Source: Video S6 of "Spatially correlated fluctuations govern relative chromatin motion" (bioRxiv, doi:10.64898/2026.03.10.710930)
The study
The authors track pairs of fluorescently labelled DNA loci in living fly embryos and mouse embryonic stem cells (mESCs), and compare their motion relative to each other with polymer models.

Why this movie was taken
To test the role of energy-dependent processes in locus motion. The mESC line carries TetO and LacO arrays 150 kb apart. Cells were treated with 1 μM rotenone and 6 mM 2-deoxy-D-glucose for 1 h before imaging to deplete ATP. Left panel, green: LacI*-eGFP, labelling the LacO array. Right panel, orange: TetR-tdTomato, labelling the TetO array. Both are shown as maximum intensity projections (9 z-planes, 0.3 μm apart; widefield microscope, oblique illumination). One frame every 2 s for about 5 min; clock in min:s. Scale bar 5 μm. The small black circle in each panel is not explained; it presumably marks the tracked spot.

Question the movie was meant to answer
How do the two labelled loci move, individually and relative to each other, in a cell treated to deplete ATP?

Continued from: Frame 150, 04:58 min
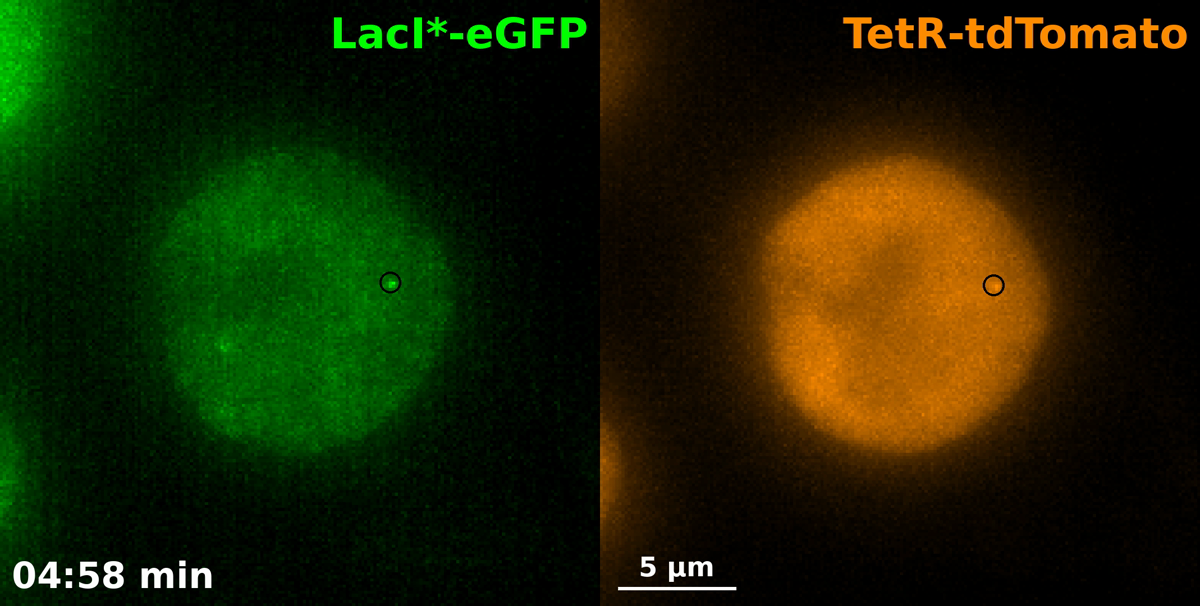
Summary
Chromatin is a tethered polymer: thermal collisions jostle each locus, its neighbours pull it back, and surrounding chromatin or the whole nucleus can carry it along. In this treated stem cell, LacO and TetO stayed together throughout, with a projected gap of about 0.13-0.37 µm (mean 0.24 µm) and no lasting trend. Each typically stepped about 0.05 µm per 2 s.

The larger moves were shared and often reversed. The pair went one way along the nearby nuclear edge by 00:52, back by 01:30, then 0.55-0.6 µm the first way by 02:08. It went out and back by about 0.5 µm between 02:56 and 03:34, lay about 1.3 µm from its start at 04:06-04:16, then partly returned and ended quiet about 0.9 µm away.

Nuclear rotation is well supported. The repressor pattern of the nucleus, apart from the loci, turned by about 10° until 03:16 and roughly half-way back by the end, in step with the loci, and the LacI*-eGFP patch circled by a similar angle. From 03:16 to 04:12 the whole nucleus also drifted about 0.25 µm. Rotation and drift together explain most of the loci's path. About 0.2-0.4 µm is left over, which suggests local chromatin displacement or a tilt hidden by projection.

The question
This movie answers partly. Individually, both loci kept moving after treatment, by up to about 1.3 µm from the start, in stop-and-go drifts with reversals, mostly as passengers of the nucleus. Nuclear turning and drift are usually removed before locus mobility is measured (PMC9729113). Relative to each other they moved little: their separation varied by only about 0.04 µm along each axis, near the localisation error, around a nearly fixed offset of about 0.23 µm.

In the single untreated example (Video S5) the separation varied by about 0.10-0.15 µm along each axis, and its mean squared change over 40 s was about six times larger (0.036 against 0.006 µm²). Individual displacement was not larger there. So relative motion is weaker in this treated cell, as expected if ATP-driven processes agitate chromatin, but two cells cannot establish the cause. Many cells and proof of ATP depletion are needed. Projection hides depth, channel offset is unknown, and the 03:44 jump, almost certainly a tracking error, must be excluded.

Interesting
1. *The nucleus turns and reverses by several degrees after ATP depletion (01:30-02:08, 02:56-03:34, 04:16-04:30).* Residual motor activity, elastic recoil or rocking of the whole cell could drive this. The turn is fairly secure, its cause is not. Label lamin and many chromatin sites, add an ATP sensor, and inhibit actin or microtubules.

2. *A LacI*-eGFP patch without an obvious TetR-tdTomato counterpart persists across the nucleus (clear from 00:52 to 04:58).* It may be off-target binding or a repressor aggregate. I am fairly sure it recurs, and its turning with the nucleus suggests one object held in chromatin. Test with cells lacking LacO, and with IPTG if LacI* still responds to it.

3. *TetR-poor central regions keep broadly the same layout from 00:04 onward, apart from turning with the nucleus.* They could be nucleoli or dense chromatin that exclude repressor, with a stable organisation over minutes. Persistence is fairly secure, identity is a guess, and focus alters their sharpness. Test with a nucleolar marker and a DNA stain, with and without ATP depletion.

